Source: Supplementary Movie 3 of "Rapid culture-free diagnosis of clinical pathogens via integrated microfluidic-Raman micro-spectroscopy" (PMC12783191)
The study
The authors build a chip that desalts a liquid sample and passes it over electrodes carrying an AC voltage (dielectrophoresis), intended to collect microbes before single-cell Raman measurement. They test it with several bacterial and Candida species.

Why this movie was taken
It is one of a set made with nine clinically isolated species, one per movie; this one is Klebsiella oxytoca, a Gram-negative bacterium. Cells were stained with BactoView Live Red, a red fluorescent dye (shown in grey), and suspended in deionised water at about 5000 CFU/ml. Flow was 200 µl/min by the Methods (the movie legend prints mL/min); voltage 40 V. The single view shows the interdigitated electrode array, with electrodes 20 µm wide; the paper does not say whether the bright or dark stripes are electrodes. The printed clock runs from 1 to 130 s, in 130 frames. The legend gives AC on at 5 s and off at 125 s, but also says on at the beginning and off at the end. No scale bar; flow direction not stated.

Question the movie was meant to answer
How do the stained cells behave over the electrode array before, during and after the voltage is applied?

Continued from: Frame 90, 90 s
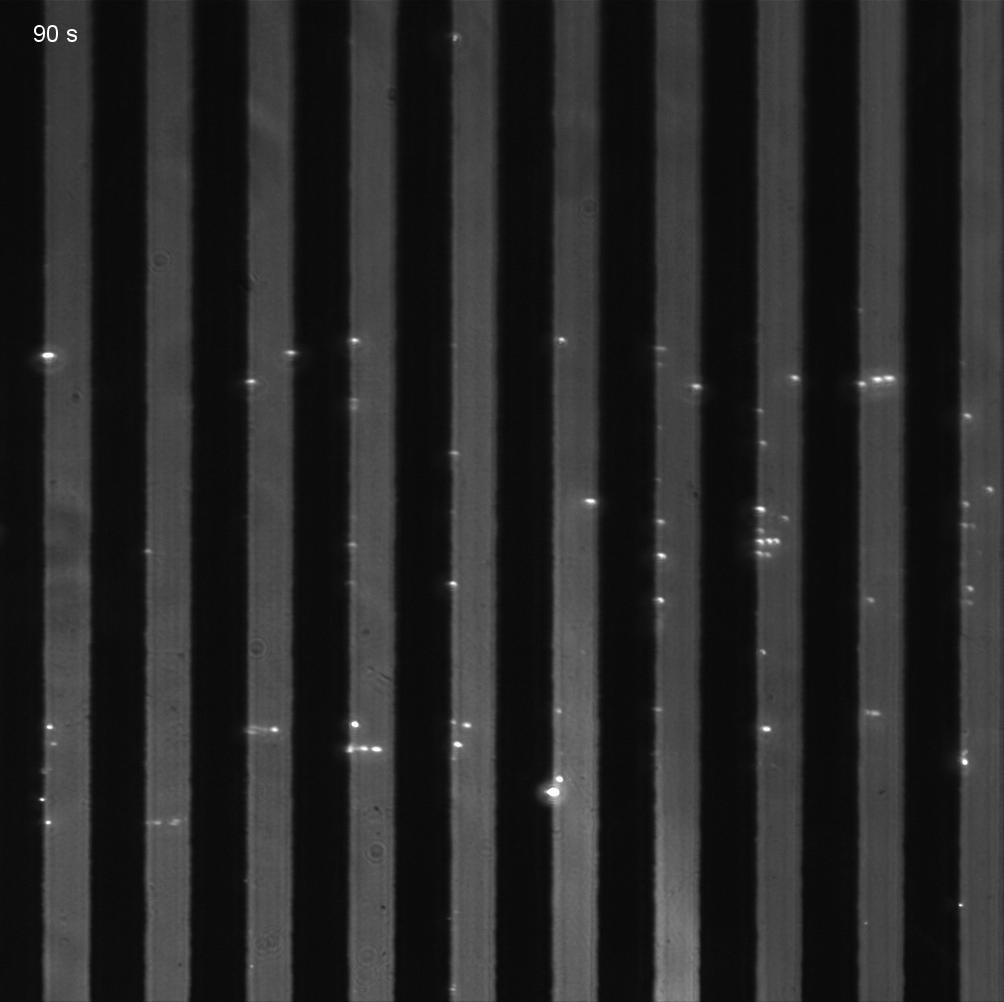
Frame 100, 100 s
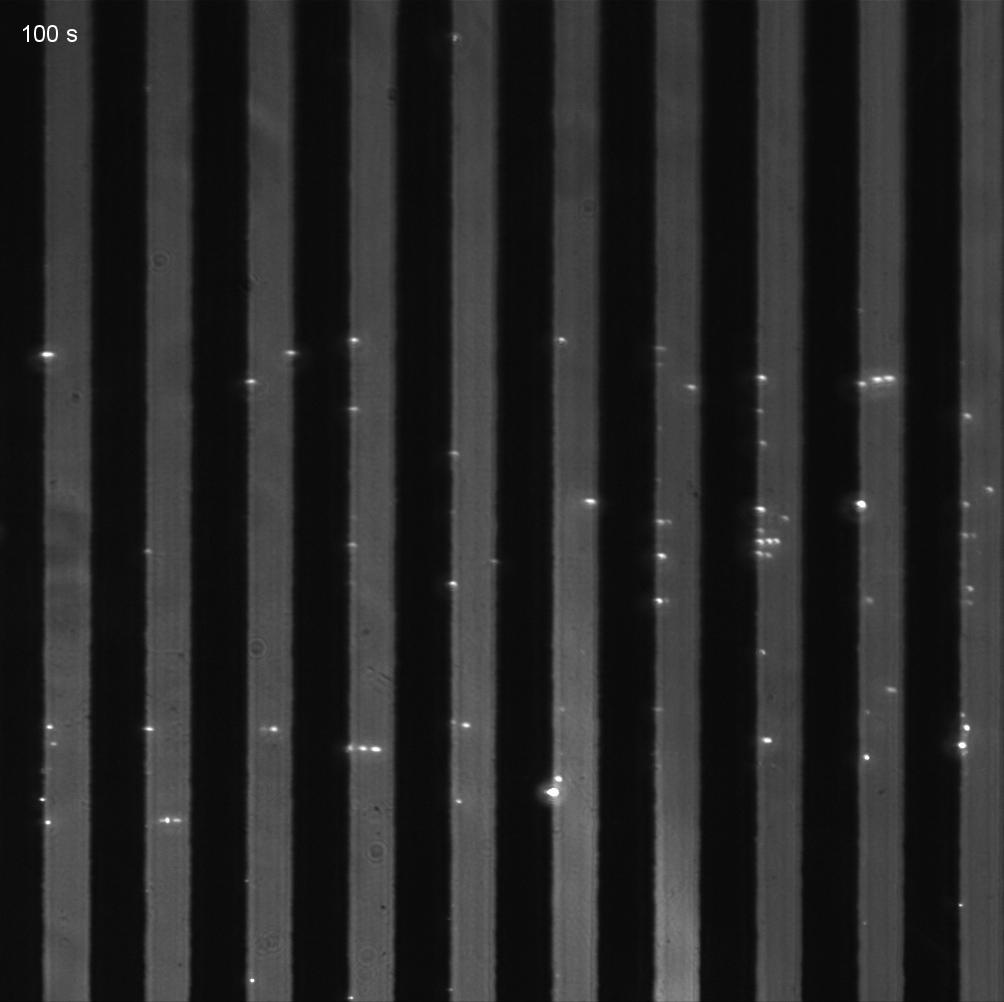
K. oxytoca cells are now rearranging about as much as they accumulate. The clearest move is on the eighth stripe: a cell held at the opposite edge through 95 s is at the favoured edge, same level, by 97 s. At 96 s it appears at both edges at half strength with no streak between, so one cell slipped its first trap and crossed in a small part of a single exposure before the next steep field caught it. This again fits flow toward the first stripe. Between 96 and 97 s the third-stripe row loses its edge-side members just as an equally bright body appears at the same level on the second stripe. Chains can therefore lose members, which are probably recaptured at the next edge.

One observation fits less well. By 92 s the ninth-stripe pair is a faint spot, with another near the opposite edge; either a member moved against the inferred flow or a newcomer lodged there.

Two seventh-stripe cells gain crosswise neighbours, as mutual attraction would predict. The sixth-stripe clump has now held for 10 s, so its capture looks firm, and the first-stripe clump also stays. A bright probable clump reaches the ninth stripe by 98 s.

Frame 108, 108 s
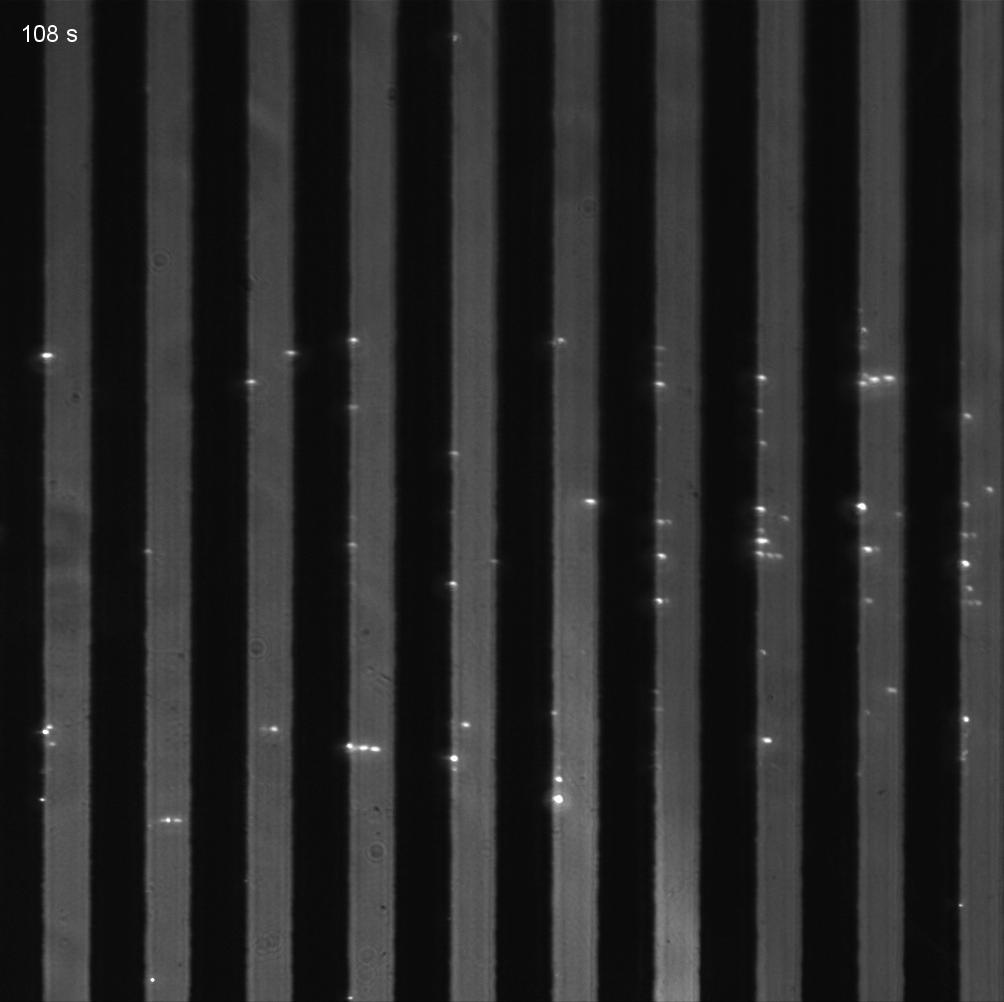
K. oxytoca cells are now mostly being passed between traps, with little net gain. A third-stripe cell is on the second by 105 s; a second-stripe cell reaches the first by 107 s, each at nearly its old level. A tenth-stripe cell released between 101 and 103 s may be the bright body at the sixth stripe's opposite edge at 103 s and on the fifth by 104 s, having skipped three stripes. The opposite edge can thus be a brief stop: a seventh-stripe cell slips from near it to the favoured edge by 107 s. All this supports flow toward the first stripe.

Between 103 and 104 s, the eighth-stripe row of three contracts to a bright edge body while the pair beside it becomes a row of three. Cells probably swapped chains or regrouped, as weak, reversible attraction would allow.

The sixth-stripe clump, which I called firmly captured, shifts a few micrometres by 108 s and loses much of its halo, so it is trapped but not fixed, and may have shed cells.

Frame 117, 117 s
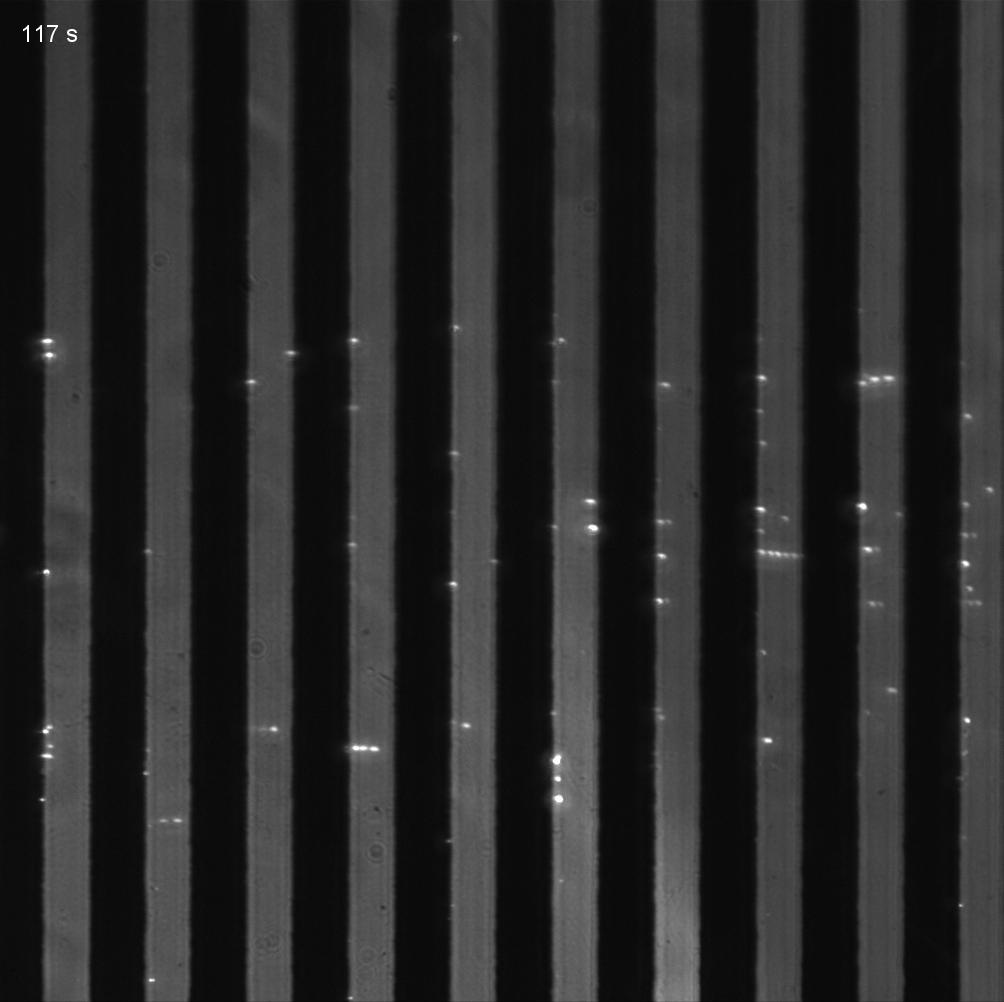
K. oxytoca cells are now building longer chains while capture continues. On the eighth stripe, the bright edge body opens into a short row by 111 s, the row beside it lengthens, and by 114 s the two have become one line of about six spots spanning the bright stripe, unchanged at 117 s. The bright body was therefore probably several bunched cells. Similar polarised particles form chains along the field but repel when side by side across it (PMC6190311), so two parallel rows would be expected to merge into one crosswise line.

The field evidently still holds: bright cells settle on the first stripe by 114 and 117 s and on the sixth by 115 and 117 s. The last, probably a clump, sits at the opposite edge beside a cell already held there, so that trap can last longer than a brief stop. A bright spot stays on the second stripe only at 112 to 113 s, and one appears at the same level on the first at 114 s, again fitting the inferred flow. Losses continue, including a fifth-stripe cell by 113 s, but arrivals exceed them.

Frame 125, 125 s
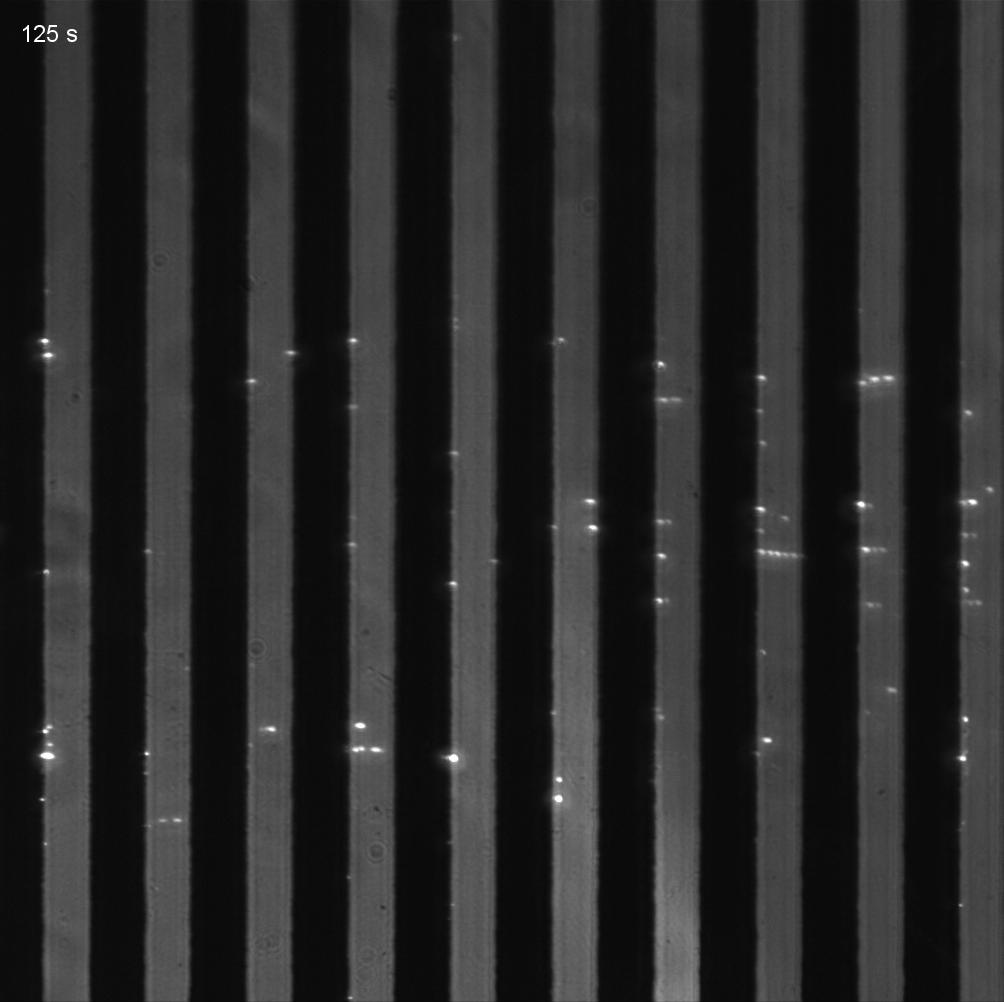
K. oxytoca cells are still held at the scheduled switch-off, and arrivals and losses are close to balance. Most edge-bound cells and the long eighth-stripe chain remain in place at 125 s, so this frame probably precedes release, or adhesion is holding them. The next few seconds should separate field-dependent holding from sticking.

Exchange continues. A fifth-stripe pair whose brighter member had held since 49 s is gone by 120 s, so even 70 s of residence does not guarantee retention. A bright body appears on the fourth stripe at the same level, as transfer toward the first stripe would predict, but it is about twice as bright as the pair, so other material may have joined it or it may be a separate arrival. The uppermost bright body of the sixth-stripe group leaves by 118 s while its two neighbours stay, so brightness still does not guarantee retention. A large, haloed probable clump reaches the fifth stripe by 122 s and holds.

On the seventh stripe, a cell held until 124 s is replaced by a crosswise pair several micrometres along the border at 125 s, perhaps because it slid and gained a partner. The fourth-stripe row opens a gap, so chain contacts still rearrange. The two opposite-edge cells on the sixth stripe persist, confirming that this trap can last.

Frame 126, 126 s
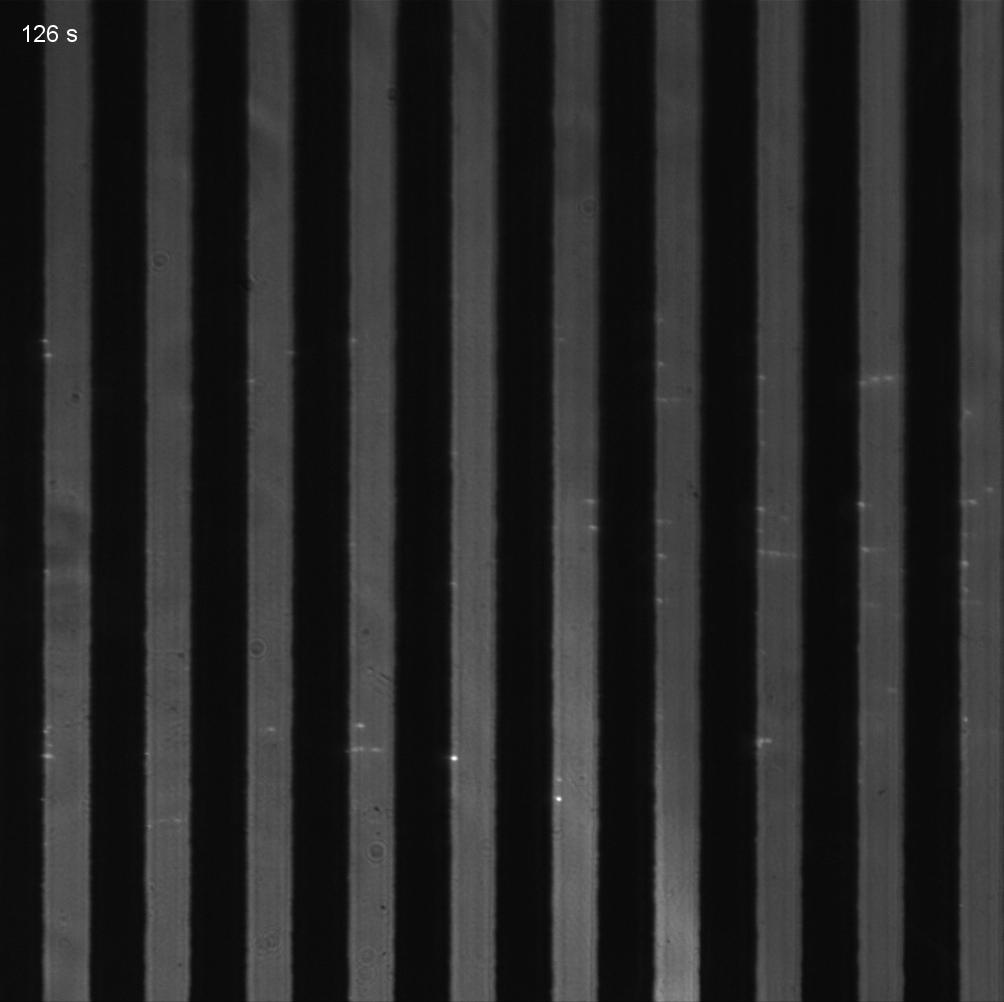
K. oxytoca cells lose their hold almost together between 125 and 126 s, which matches the legend's 125 s switch-off rather than an off at the very end. Nearly every edge-bound cell and chain, including the long eighth-stripe line, is now only a trace at its former place with about a fifth of its light, while the stripes keep their brightness. Bleaching or dimmer illumination is therefore unlikely. The fraction is nearly the same for single cells, chains and bright bodies, so they probably all let go at the same moment, early in the exposure, and were swept off; frame blending could look similar.

Without the field, induced polarisation collapses far faster than one frame, so edge pull and cell-to-cell attraction end together and flow drag wins. Opposite-edge cells fade by the same fraction, so both traps needed voltage. The cell present since 1 s fades with them. Long residence evidently gave most cells little lasting adhesion.

Two bodies stay bright, at the fifth- and sixth-stripe edges, but their halos have dropped to the same fifth. They are therefore probably large clumps, bright enough to register strongly in a partial exposure, and not cells that stayed behind.

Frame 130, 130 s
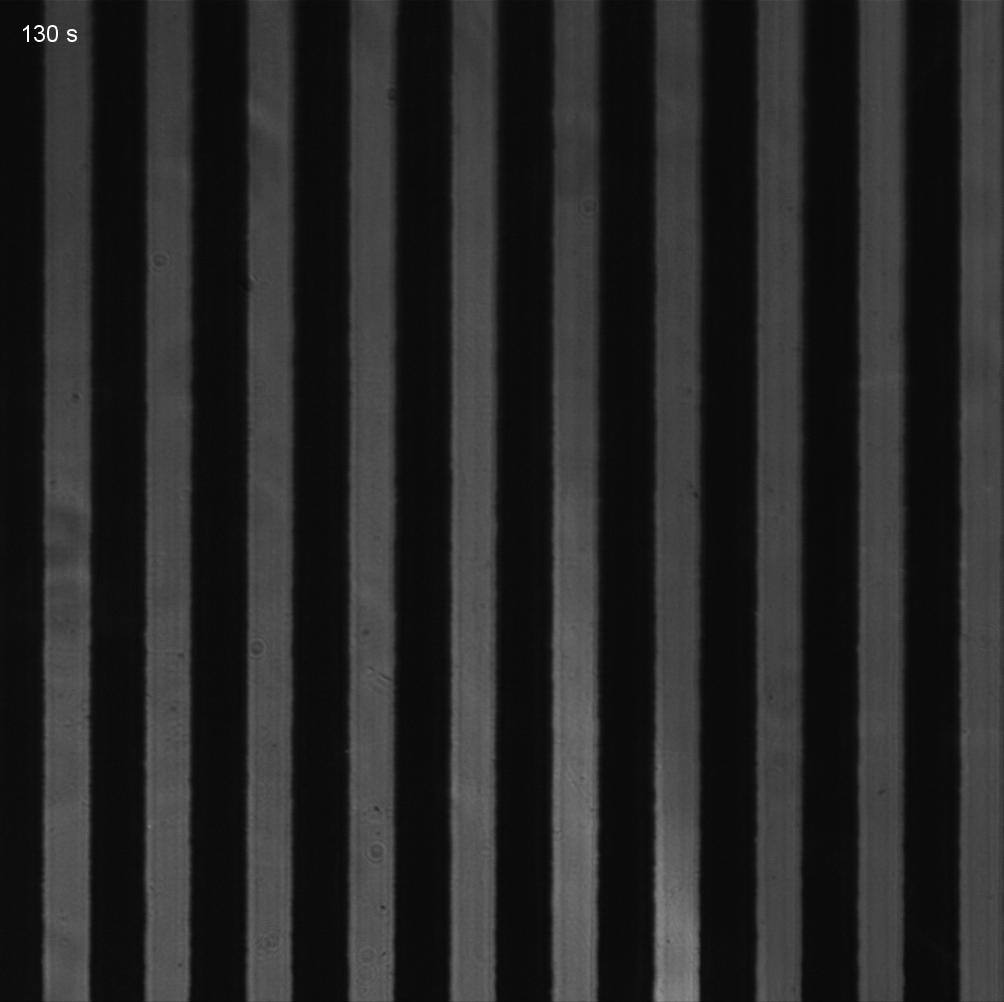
K. oxytoca cells have now left the array. The two bodies still bright at 126 s are gone by 127 s, as expected of clumps that left with the rest, and the cell present at 1 s is gone too. The borders gain no bright cells through 130 s, with no recapture at downstream edges. The earlier stripe-to-stripe transfers therefore probably needed the field at each new trap. Cells carried past without it are likely too fast, too high or too smeared to register.

Even long-held clumps left, which argues against my suggestion that surface contact strengthens with time: the hold was essentially electrical and reversible. Release is not quite total. Two faint points, on the favoured borders of the second and fourth stripes, were absent at the start and persist from 127 to 130 s with no further loss. Very faint traces also mark some former capture sites, including a crosswise one where the ninth-stripe chain lay. These are probably small amounts of stuck stained material, though a change in the surface or its background is possible.

The movie supports voltage-dependent capture and release, but not capture efficiency or viability after release.

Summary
*Klebsiella oxytoca* cells are probably polarised by the AC field, because their insulating membranes enclose ion-rich cytoplasm in low-conductivity water. Positive dielectrophoresis then draws them to steep field gradients at stripe borders, where the pull competes with drag from the flow. The array was almost empty through 7 s, apart from one spot already present at 1 s, which shifted about 1.5 µm between 5 and 7 s. Border-bound cells appeared at 8 s. Bright spots rose to nearly twenty at 46 s and about twenty-five at 57 s; counting faint ones, edge-bound spots kept rising more slowly, from nearly sixty at 57 s to almost a hundred at 125 s. Cells gathered mainly on one border of each bright stripe. Many held, while others hopped along the border, left, or moved to the next stripe, nearly always toward the first, so flow probably runs that way. From about 65 s some formed crosswise rows, the longest a line of about six spots by 114 s. Almost all let go between 125 and 126 s. The array was clear of bright cells from 127 to 130 s, with only a few faint residues.

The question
The movie answers this clearly for capture and release, and more briefly for the period before voltage. Borders are bare from 1 to 7 s, collect cells from 8 s, keep them as a population through 125 s while individuals exchange, and lose them together at 125 to 126 s. The frames at 1, 8, 46, 117, 126 and 130 s show this best. The shift of the 1 s spot and the sharp release both support the 5 to 125 s timing over a field on throughout. Two sister movies, of *K. aerogenes* and *K. pneumoniae*, also lose nearly all their cells between 125 and 127 s. The movie does not measure the voltage, the fraction of cells captured, or viability.

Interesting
Cells line up across the stripes and rows merge (111 to 114 s). This could mean that polarised cells attract end to end, so held cells help capture others. I am fairly confident of the rows, moderately of the cause. In another device, chains spanned the gaps between electrodes (PMC9048846), so the bright stripes may be gaps; cells over the dark stripes might simply be hidden. Varying voltage, frequency and cell density while measuring docking, and imaging from the other side, would test this.

Moving cells are sometimes caught in two places in one frame, each dimmer, with their summed light conserved (34, 83 and 96 s). This supports one cell jumping quickly between traps. I am fairly confident. Faster imaging would show the path and speed.

Held spots dim by very different amounts. The bright sixth-stripe body falls smoothly to less than half between 46 and 90 s, while the 1 s spot loses only about a tenth of its total light by 125 s. Uniform bleaching therefore cannot explain it alone; dye loss, membrane damage or local light dose might. I am confident of the dimming but not the cause. Comparing light doses and adding a membrane-integrity dye, with dead-cell controls, would help.

The 1 s spot stays put before the field, shifts as it comes on, and leaves with the rest at switch-off. It may have been weakly attached and then loosened by the field. Confidence is moderate, because it is one spot. A longer field-free baseline and a no-voltage control would test it.

